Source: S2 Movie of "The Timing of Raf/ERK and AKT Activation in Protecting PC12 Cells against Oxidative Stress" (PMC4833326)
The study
The authors use light-controlled proteins to switch on either the Raf/ERK or the AKT signalling pathway at chosen times in cultured cells, and test how the timing of activation relates to cell death under oxidative stress.

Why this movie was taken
It is part of the basic characterisation of the AKT tool, with no oxidant involved. A live NIH 3T3 cell (mouse fibroblast line) expresses two engineered proteins. CRY2-mCherry-AKT (red, left panel) is AKT lacking its PH domain, fused to the light-responsive protein CRY2. CIB1-GFP-CAAX (green, right panel) carries CRY2's interaction partner CIB1 and a CAAX motif that tethers it to the plasma membrane, so green marks that membrane. Pulsed blue light through a GFP filter cube is the stimulus. Imaging is epifluorescence with a 100x oil objective. The printed clock runs from 0 to 120 s over 13 frames. The green image is present in the first frame; the right panel is blank white in the last. Scale bars 20 µm.

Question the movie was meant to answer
Does the distribution of CRY2-mCherry-AKT in the cell change under blue light, and if so, how and how soon?

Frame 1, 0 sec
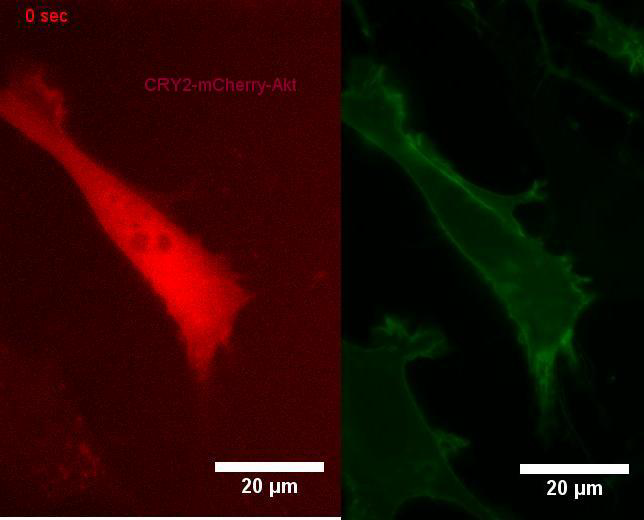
AKT normally becomes active at the plasma membrane: growth-factor signalling makes the lipid PIP3, AKT's PH domain binds it, and membrane-associated PDK1 and mTORC2 phosphorylate the kinase. In this fibroblast, light is meant to replace the lipid step. The AKT lacks its PH domain and carries CRY2, which on absorbing blue light should bind CIB1, held at the membrane by its lipid-modified CAAX tail. The experiment asks whether that binding draws the kinase out of the cytosol, and how fast; it reports location, not AKT activity.

At 0 s the two partners are still largely apart. CRY2-mCherry-AKT fills the cell smoothly and has no bright rim, as expected for a freely diffusing protein; it is strongest where the cell body is thick, since epifluorescence sums through depth. Two round areas exclude it, probably nucleoli, which would mean that it also enters the nucleus, though vacuoles are possible. CIB1-GFP-CAAX outlines the cell edge, ruffles and the thin forked side protrusion, where the kinase is barely detectable because so little cytosol fits there. The neighbouring cell has the anchor but little CRY2-mCherry-AKT. Exciting GFP itself delivers blue light, so this is the state at, or just before, the start of stimulation.

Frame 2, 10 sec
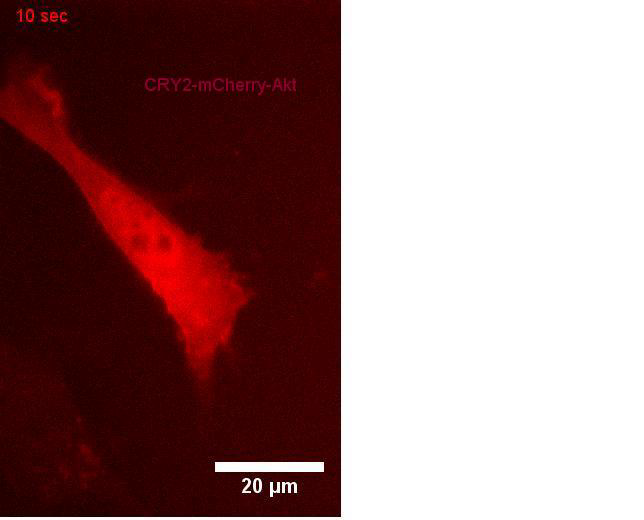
CRY2-mCherry-AKT has begun to move from the cytosol to the plasma membrane within the first 10 s. The kinase now picks out the ruffle at the narrow end of the cell, the spiky margin of the broad end and the thin tail beyond it, while the cell body dims slightly. CIB1-GFP-CAAX already marked these ruffles, spikes and tail at 0 s, so the kinase is most likely filling existing membrane rather than the cell growing new protrusions. A small focus shift could sharpen the edges, but would not easily explain signal gained at the margin and lost inside.

Underneath, blue light has probably switched CRY2 into its CIB1-binding form, and diffusing kinase is captured wherever it meets the anchor. Diffusion across a few micrometres takes about a second, so it should not be limiting. Recruitment is partial: the body remains brightest, and the two round exclusions persist. The anchor is not shown at this time, so co-localisation rests on its 0 s pattern.

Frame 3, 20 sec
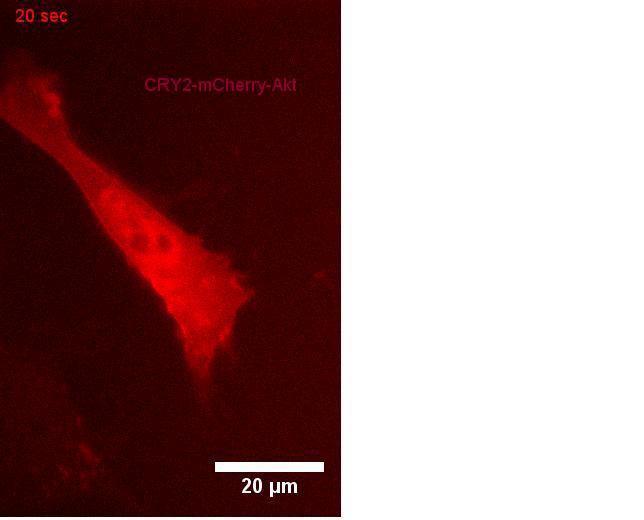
Recruitment continues at nearly its initial pace. CRY2-mCherry-AKT has now lost about 11–18% of its starting signal in the neck and broad end, close to twice the loss at 10 s, while the spiky margin and small patches just inside stand out more, as expected if anchored CIB1 is still capturing kinase from the soluble pool. Signal over the whole cell has fallen only about 2%, so bleaching explains little of the dimming. The inner patches are less certain: they could be folded membrane or internal membrane carrying the anchor, or CRY2 clusters, which membrane recruitment promotes in other cells (PMC5601944).

The loss looks uneven: the region around the two round exclusions keeps its signal as the broad end fades. If those are nucleoli, this may be a nuclear pool that must exit through nuclear pores before it can meet the anchor, and so drains more slowly; cell thickness could also explain it.

At the narrow end, the ruffle has changed from a continuous band into a few compact spots. The membrane is probably folding and moving, as fibroblast ruffles normally do, so its brightness mixes kinase binding with stacked membrane. This change cannot be credited to AKT signalling.

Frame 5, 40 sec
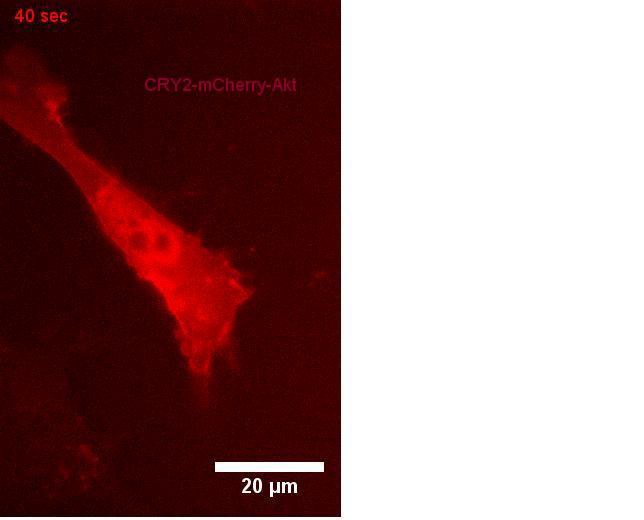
CRY2-mCherry-AKT is still leaving the cytosol for the membrane, and much of this interval's change is already visible by 30 s. The narrow neck of the cell dims while its edges begin to show as fine lines, and the spiky margin of the broad end sharpens. Near the tail, small rounded folds or bulges now have kinase-bright outlines and dimmer interiors, as expected if the protein is held on membrane rather than filling the volume. Whether these bulges are new or only newly outlined is unclear.

The zone around the two round exclusions keeps its signal, and its end toward the neck is now fairly sharp, with smaller dark spots inside. A boundary of this kind favours a slowly draining nuclear pool over thickness alone. The extra spots fit several nucleoli, common in mouse cells, but vacuoles remain possible without a nuclear marker.

The ruffle at the narrow end keeps changing shape, so its brightness is a poor measure of recruitment.

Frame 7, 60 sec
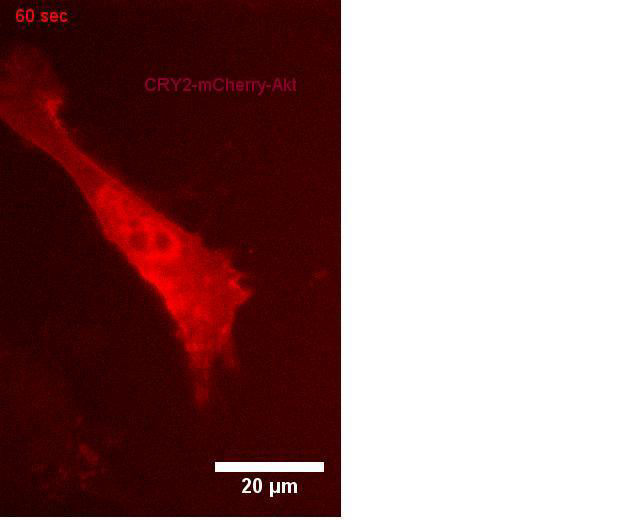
Recruitment appears to be nearing a plateau: CRY2-mCherry-AKT still outlines the neck and spiky margin, but the contrast between membrane and cytosol changes much less than in the first 40 s. The easily reached soluble kinase may be mostly captured, or the available CIB1 mostly occupied. The interior still gives roughly 70–80% of its starting signal, but epifluorescence adds kinase bound to the membrane above and below, so this does not show how much remains free. In NIH 3T3 cells carrying CRY2-mCherry-Raf1 and a similar anchor, kinase left the membrane with a half-life of about 5 min after the light went off (PMC3965503), so repeated pulses should hold this state.

The clearest change is in the tail. The kinase-outlined bulge at its base persists at 50 s, then is gone by 60 s, while the tail beyond brightens to a compact tip without clearly lengthening. A smaller bump on the margin beside it remains. The larger bulge probably flattened or slid into the tail, carrying membrane-bound kinase; it could be a retracting bleb. A focus shift could contribute, so the brighter tail is weak evidence for new recruitment.

The zone around the round exclusions remains bright, consistent with a nuclear pool that is still largely retained.

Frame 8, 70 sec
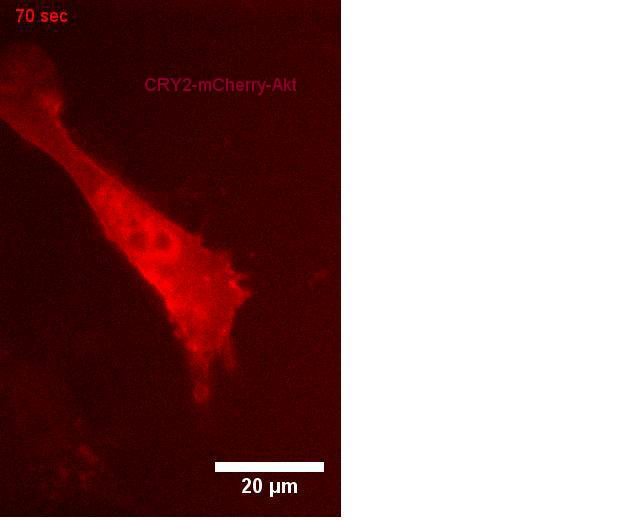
Recruitment still looks close to its plateau. CRY2-mCherry-AKT keeps the same pattern in the neck and at the spiky margin, with no clear further loss from the cytosol. Capture and release at the membrane are probably near balance, though a location signal alone cannot show whether bound molecules are exchanging. The zone around the round exclusions also stays bright, so any nuclear pool has not visibly drained in these 10 s.

The membrane itself keeps moving. At the tail tip, the compact bright spot of 60 s is now a small ring, about 2–3 µm across, with a dimmer centre. This is probably a small bleb or rounded fold with kinase held on its membrane, which supports the earlier reading of the tail bulges as short-lived membrane shapes. The ruffle at the narrow end has softened into a rounder, more diffuse lobe; because a slight focus change could both blur it and turn a bright spot into a ring, the bleb reading is tentative.

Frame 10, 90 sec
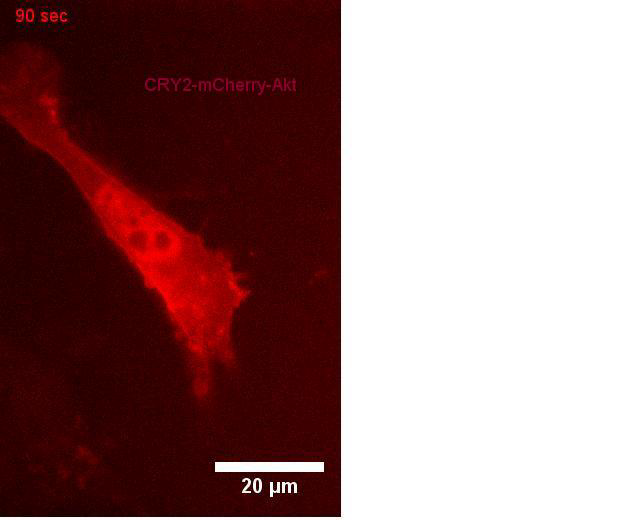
CRY2-mCherry-AKT stays near its recruitment plateau: the outlined neck and spiky margin persist, with little further transfer from cytosol to membrane. Continued blue pulses are probably keeping enough CRY2 in its CIB1-binding form to replace complexes that come apart, although this cannot show turnover.

The kinase pool around the round exclusions now stands out more clearly as an elongated body about 20 µm long, brighter than the neck and containing several dark spots. That shape strengthens the case for a nucleus with multiple nucleoli. The nuclear envelope would separate this pool from the membrane anchor, leaving slow export as a likely limit on further recruitment. The sharper detail may be a focus change, so it does not show that kinase is entering the nucleus.

The narrow-end ruffle again shows compact spots, and the tail-tip ring becomes a small bright knob. Membrane folding probably continues, but the spots' return suggests that the softening at 70 s was partly focus.

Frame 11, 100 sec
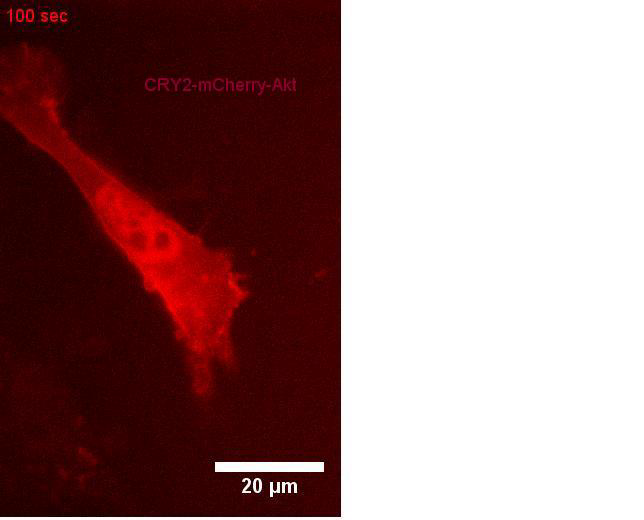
The system is holding its recruited state: CRY2-mCherry-AKT still lines the neck and spiky margin, with no clear further loss from the cytosol over these 10 s. Blue pulses are probably still renewing CRY2–CIB1 complexes as fast as they separate. The elongated pool around the dark round areas also stays bright, so if it is nuclear, export remains too slow to drain it visibly on this timescale.

The membrane carrying the kinase keeps changing shape. The bright knob at the tail tip opens into an elongated, kinase-edged outline about 3 µm wide and 5 µm long with a dimmer interior, as expected if the protein sits on membrane rather than filling the tail. The cell margin leading down to the tail base also brightens into a clearer line. The compact spots in the narrow-end ruffle soften again, while the fine streaks already present in its outer part shift. Continued folding and unfolding of membrane probably explains much of this, though a small focus change could contribute. These local changes in brightness therefore do not show kinase release or a new round of recruitment.

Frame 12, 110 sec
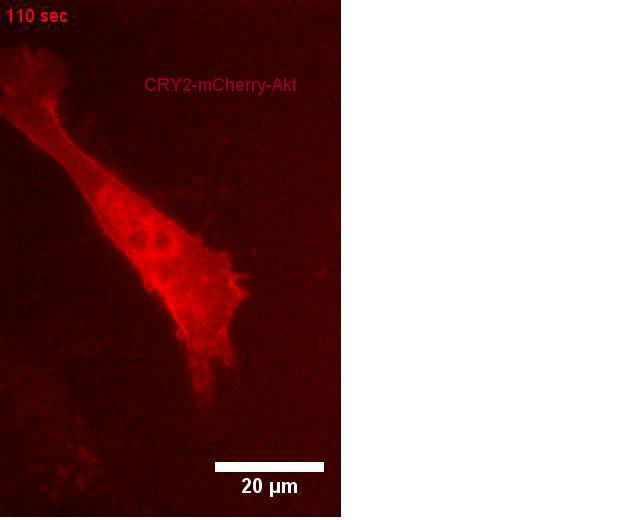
The recruited state holds at 110 s: CRY2-mCherry-AKT still lines the neck and the spiky margin, with no clear further loss from the cytosol. The neck's edges now show as finer lines, but the dark round areas blur at the same time. This suggests the focal plane has moved away from mid-nucleus toward the thinner cell edge, so the sharper lines are not good evidence of more kinase binding. The probable nuclear pool stays bright despite the blur, consistent with slow export.

Beside the neck, a faint, thin process about 5 µm long becomes distinct, pointing away from the cell and carrying a little kinase. It may be a filopodium or the edge of a membrane flap, either newly extended or newly in focus.

The small bump that has persisted on the margin beside the tail base now resolves as a ring about 2 µm across with a dim centre. It is probably a small bleb whose membrane carries the kinase while little remains in its lumen, which would be local evidence of membrane binding; a fold brought into focus could look similar. The tail tip fades further, through either retraction or defocus, and the narrow-end ruffle keeps reshaping.

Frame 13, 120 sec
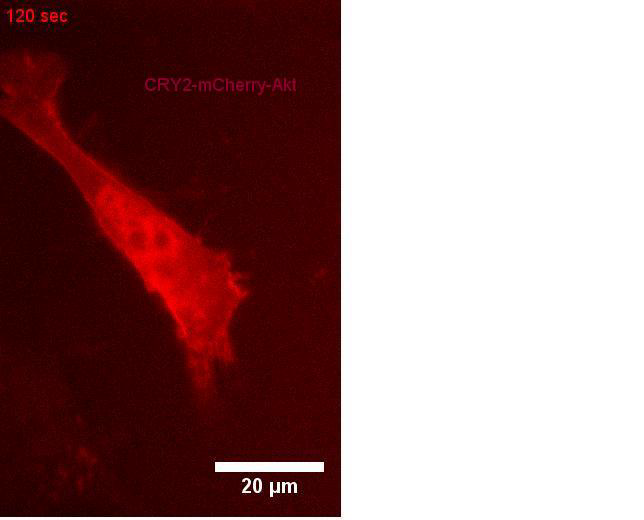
The cell ends the movie in its recruited state: CRY2-mCherry-AKT still lines the neck and spiky margin, and the cytosol does not visibly lose more in these 10 s. The elongated pool with dark round areas stays bright behind its rounded end, so two minutes of light have not emptied what is probably the nucleus.

The membrane keeps remodelling. The narrow-end ruffle draws in along one side, from a rounded lobe to a flared shape. The thin process beside the neck persists and tilts, which favours a real, moving protrusion or membrane edge over a passing focus effect. The ring at the base of the tail is no longer distinct; a bleb may have flattened, or focus may have shifted.

Overall, the kinase does redistribute: recruitment is visible by 10 s, about half of the cytosolic loss is reached by 20 s and roughly 80% by 40 s, after which it nears a plateau. The probable nuclear pool stays behind. Light-induced CRY2–CIB1 binding is the likely cause, although this movie has no dark control and no later view of the anchor. AKT phosphorylation and reversal in darkness remain untested here.

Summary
AKT normally reaches the plasma membrane by binding PIP3 through its PH domain. Here that domain is missing, and blue light should instead make CRY2 bind membrane-anchored CIB1. At 0 s, CRY2-mCherry-AKT fills the cell body smoothly, while CIB1-GFP-CAAX marks edges, ruffles and tail. By 10 s the kinase begins to outline ruffle, spiky margin and tail as the cytosol dims. Through about 40 s the neck and broad end lose roughly 20–25% of their signal and their edges sharpen. From about 60 s to 120 s the pattern is close to a plateau, with at most a slow further loss, probably because the easily reached kinase is captured or the available CIB1 is occupied, with light pulses renewing the complexes.

A pool about 20 µm long, with dark round areas that are probably nucleoli, keeps its signal throughout; if it is nuclear, the envelope separates it from the anchor. Meanwhile the ruffle and tail keep changing shape, and a thin process appears beside the neck at 110 s, so local brightness does not measure binding alone.

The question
Yes: CRY2-mCherry-AKT shifts from cytosol to cell edge. The shift is visible in the first frame after the start, so it begins within 10 s; about half of the cytosolic loss is reached by 20 s and roughly 80% by 40 s. Comparing 0 s with 20, 70 and 100 s shows it best, in the dimmer neck and the sharper spiky margin. Earlier work with CRY2-mCherry-Raf1 in NIH 3T3 cells needed three pulses, 10 s apart, for 50% recruitment (PMC3965503), which fits this pace. Light dose per pulse, rather than diffusion, may therefore set the speed.

The movie answers how soon and in what direction clearly, but the cause only partly. It has no dark control and the anchor appears only at 0 s. Whole-cell signal falls just 3% by 40 s and 6% by 120 s, so bleaching is a small part of the early cytosolic loss, but focus changes affect the edges. The fraction moved cannot be read off, because interior signal includes kinase on the membrane above and below and the display scaling is unknown. Ten-second sampling cannot resolve the onset. AKT phosphorylation and reversal in the dark are not tested.

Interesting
1. The probable nuclear pool stays bright for two minutes. Slow export could limit recruitment and leave AKT unavailable to the membrane. In the study's companion movie, CRY2-mCherry-Raf1 instead leaves a dark oval of similar length, probably the nucleus, so the two kinases seem to differ in nuclear entry. I am fairly confident the pool is nuclear, less so about export. A nuclear dye with confocal imaging, then a nuclear export signal added to the construct, would test this.

2. The tail region forms bulges and rings: a bulge at its base around 30–50 s, a ring at its tip at 70 s, and a longer-lived bump beside it that resolves as a ring at 110 s. They could be blebs, from ordinary contractility, phototoxicity or recruited AKT. The shape changes are fairly clear, but the cause is unknown and focus contributes. Compare dark-kept cells, kinase-dead AKT and a myosin inhibitor, using a separate far-red membrane marker.

3. The forked side protrusion is rich in CIB1-GFP-CAAX at 0 s, yet the kinase never becomes prominent there. Its thin neck may slow delivery, or it may have retracted or left focus. My confidence is low. Imaging both proteins throughout, in a thin optical section, would distinguish these.

